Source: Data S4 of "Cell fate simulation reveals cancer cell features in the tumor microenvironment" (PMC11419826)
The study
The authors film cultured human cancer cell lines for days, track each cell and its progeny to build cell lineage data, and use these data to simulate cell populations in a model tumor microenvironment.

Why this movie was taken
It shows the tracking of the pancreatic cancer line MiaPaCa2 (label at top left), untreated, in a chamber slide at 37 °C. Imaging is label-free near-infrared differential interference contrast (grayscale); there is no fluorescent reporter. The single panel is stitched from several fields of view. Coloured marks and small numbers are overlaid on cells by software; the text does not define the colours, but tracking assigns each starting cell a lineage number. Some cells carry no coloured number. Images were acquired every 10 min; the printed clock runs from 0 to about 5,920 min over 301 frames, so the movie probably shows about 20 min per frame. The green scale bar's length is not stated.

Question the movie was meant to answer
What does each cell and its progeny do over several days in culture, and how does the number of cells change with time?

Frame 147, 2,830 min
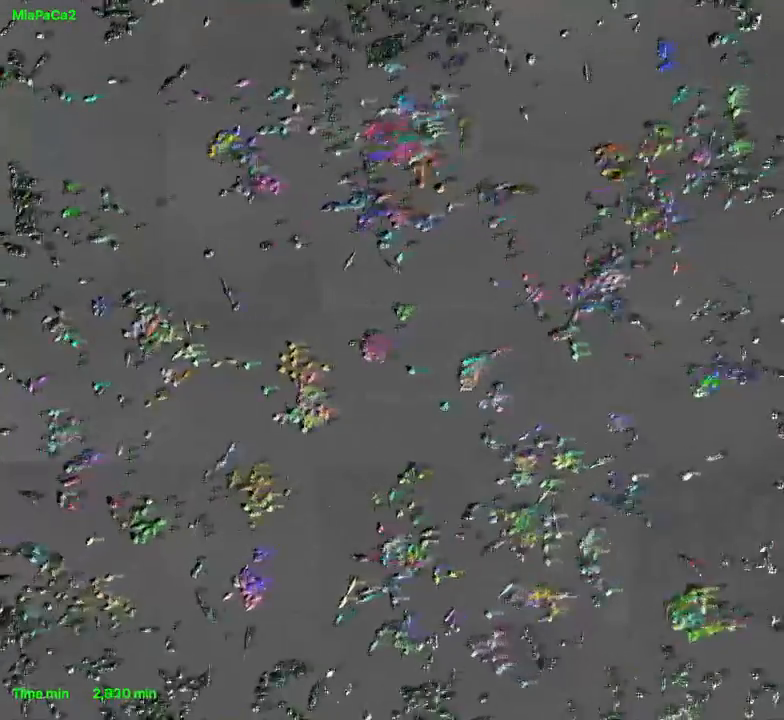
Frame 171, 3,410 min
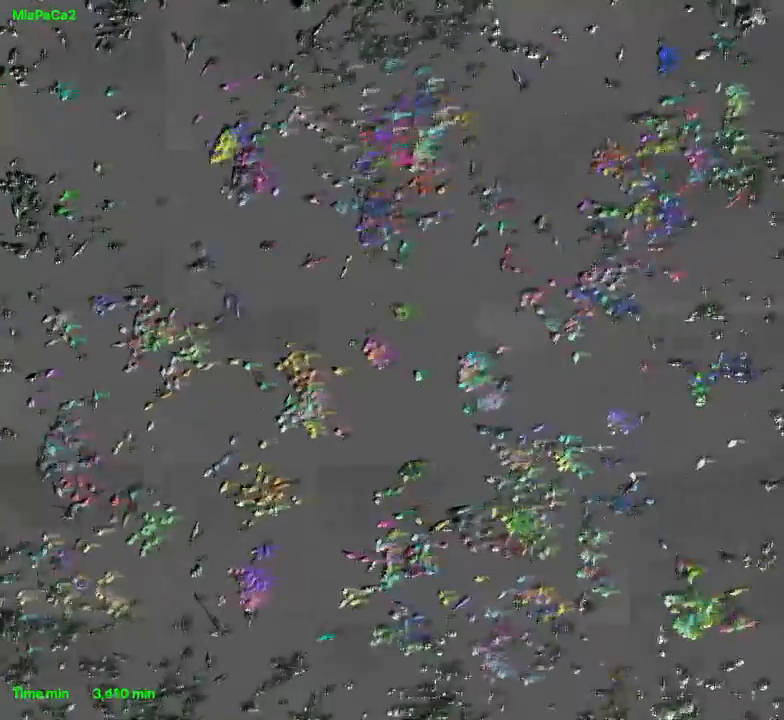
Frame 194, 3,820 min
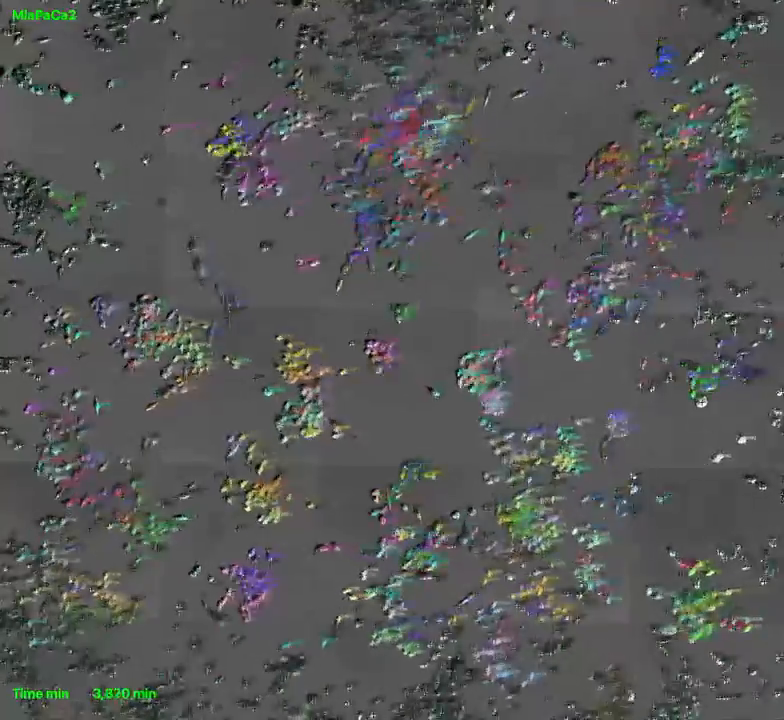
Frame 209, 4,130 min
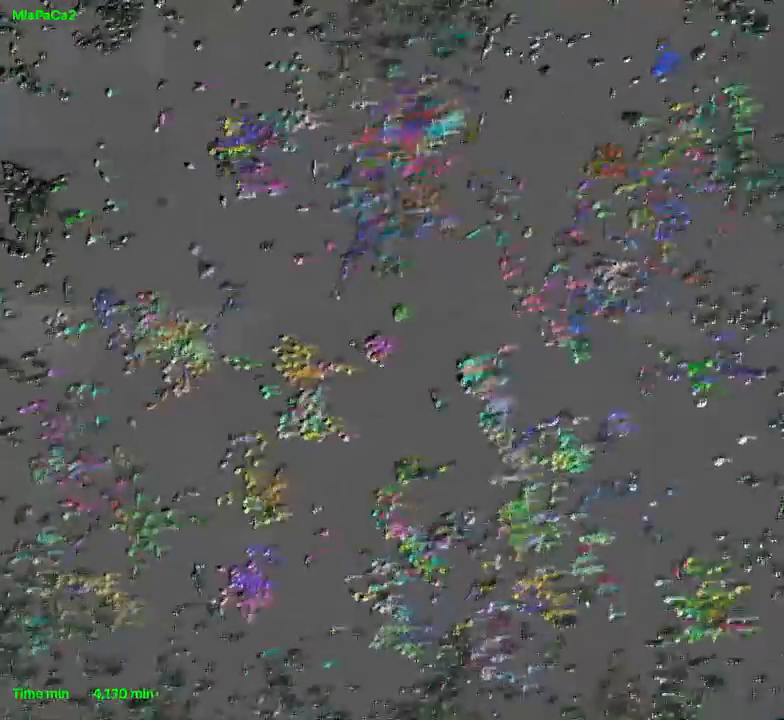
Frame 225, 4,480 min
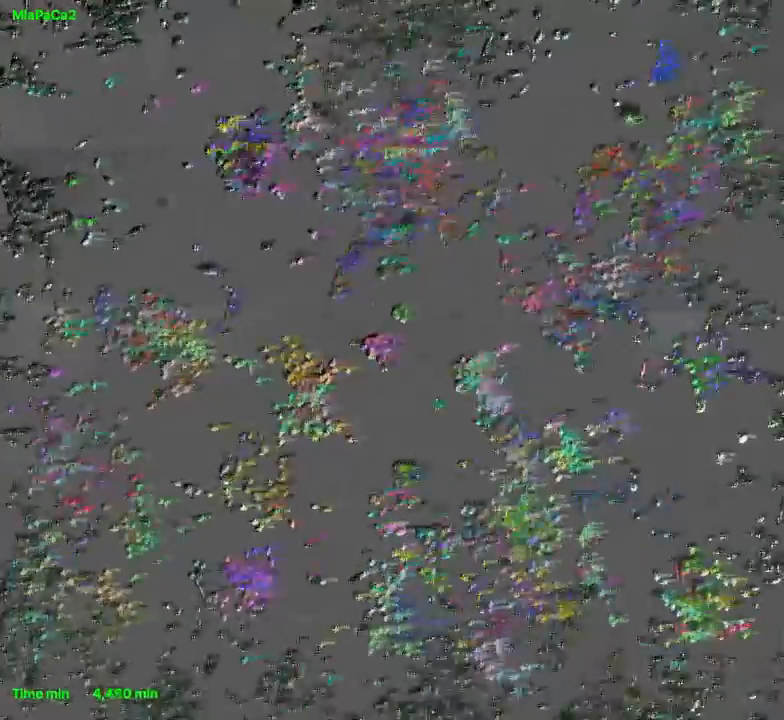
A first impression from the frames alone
Two divisions noted separately probably belong to one lineage, and its sister pairs behave differently in successive generations. The notes treat the pair at about 2,400-2,490 min (daughters several cell lengths apart by 2,930 min) and the pair at about 4,590-4,670 min (adjacent for more than seven hours) as examples of different sisters. In the close-ups, one of the first two daughters seems to stay alone in this gap and drift slowly toward the column until it becomes the second pair. If so, sister separation changed within one lineage between generations. That argues against sister cohesion being a fixed, inherited family trait. Nearness to the column, cell state or chance could matter more. Continuity between sampled frames is inferred.

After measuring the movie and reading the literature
One cell family's sisters part, then stay together
In one pancreatic cancer cell family followed through the movie, two successive sister pairs crawled apart and a third pair stayed touching for about twelve hours, but one family with three pairs cannot tell whether staying together is inherited, local or chance.

The test that would decide the wider claim, sister distances across many families, could not be run: lineage numbers are unreadable, the overlay is too blurred and the published trees lack positions. What follows rests on one family and three sister pairs.

The first reader suspected that two divisions in the bare gap, about 34 hours apart, belong to one family. They do. A migrating cell enters the gap, rounds up and divides at about frames 121-125. One daughter stays alone in the gap. It was tracked in every frame from 138 to 224 with no step above 4.9 px, and then divided. Drift is negligible.

The two sister pairs differ. The first was 32 px apart at frame 138 and about 62 px, or 95 micrometres, at frame 160. The second lay 6-10 px apart between frames 230 and 262 and was one touching object for about 12 hours. It had loosened to about 15 px by frame 270, so its cohesion was not permanent.

Tracing back adds a pair. The mother is probably a daughter of a founder that divided near frame 28, and those sisters were about 45 px apart by frame 51. The link past a green round cell and the central patch is by eye. The record is apart, apart, together: 2 of 3 parted.

This rules out an invariable habit in this family and nothing wider. Two other families that I looked at stay compact to about frame 170, which hints at family differences and speaks against the reader's emphasis. A blue family shows sisters touching, 16-20 px apart, then touching again, so together or apart also depends on when one looks.

The cause is untested. Nearness to the column fits weakly, 25 px before the cohesive division against 35 px before the parting one. The surviving cell slowed from about 5 to about 2 micrometres per hour before dividing, but the mother of the parting pair was slow too, at 3.4, and the same cell had been slow earlier, at 1.5. Motility state is my preferred reading, and chance alone would suffice.

The examined text, Figures 1-3 and two of 29 lineage pages do not report sister spacing. The nearest opened paper, PMC7211847, finds speed incompletely inherited in four other lines, with mother-daughter values of 0.45-0.69. Variation within one family is what that predicts. This is a sound observation of a known kind, with low interest.

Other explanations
1. Chance alone, independent movement: about 40% sufficient by itself. For: one change in three pairs. Against: nothing decisive.
2. Nearness to the column: about 15% as main cause. For: nearest other object 24.7 px away before the cohesive division, 35.1 px before the parting generation 2 division, about 34 px before generation 1. Against: the difference is about 10 px, under one cell length; B moved towards the column and away from its sister; n=3.
3. Age, density or late-culture slowing: about 20% as contributor; not testable with one family. Against: compact families exist early in the movie.
4. The category is unstable: together or apart depends on when one looks. For: the generation 3 pair had loosened to 15 px by frame 270; in the blue family at (661,54) the sisters formed one object at frames 42-62, stood 16-20 px apart at 74-110 and one object again at 122-134. This weakens any scoring of a pair as cohesive or not. Against: at matched lag the three pairs still differ (24, 32, 8-9 px).
5. Mistaken identity or chance meeting: under 3% for frames 96-262; about 10% for the link back to the frame 1 founder.
6. Stage drift or stitching: excluded at this scale.
Probabilities overlap.

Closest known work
Nearest: PMC7211847 (opened, passages). It tracks families over three divisions in MCF7, MDA-MB-231, HT1080 and HeLa; speed is strongly but incompletely heritable, and Figure 1a's caption describes a mother whose two daughters moved outwards left and right. Same: motility across generations in cultured cancer cells. Different: speed, not sister distance; not MiaPaCa2. Left as new: one MiaPaCa2 family's sister distances over three generations, an anecdote.
PMC5702049 (opened, passages): in intestinal organoids 70% of sisters stay neighbours and 30% separate. Same: both outcomes coexist. Different: epithelium, linked to basal tethering.
PMC4802345 (opened, passages): HeLa lineage tracking of the same kind; no sister spacing in the passages returned.
PMC9708068 (abstract opening only): symmetric proliferation of sisters in organoids; different trait.
PMC6039982 (abstract opening only): pedigree correlations in A549 under toxin; different condition.

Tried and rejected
Hue-based spread of five other families: erratic counts, zero pixels for one family; not used. A first attempt returned nothing. Reading the lineage number from enlarged pixels failed. B's own division could not be timed because it merges with column cells after about frame 166. Automatic picking of isolated founders also picked debris and specks. The HeLa sheet was too crowded to score. Division times were not matched to Data S2: only two pages viewed, and its axis ends near 545 while the movie has 597 time points. Pre-division speed as a predictor failed: the mother of the parting pair was slow as well.

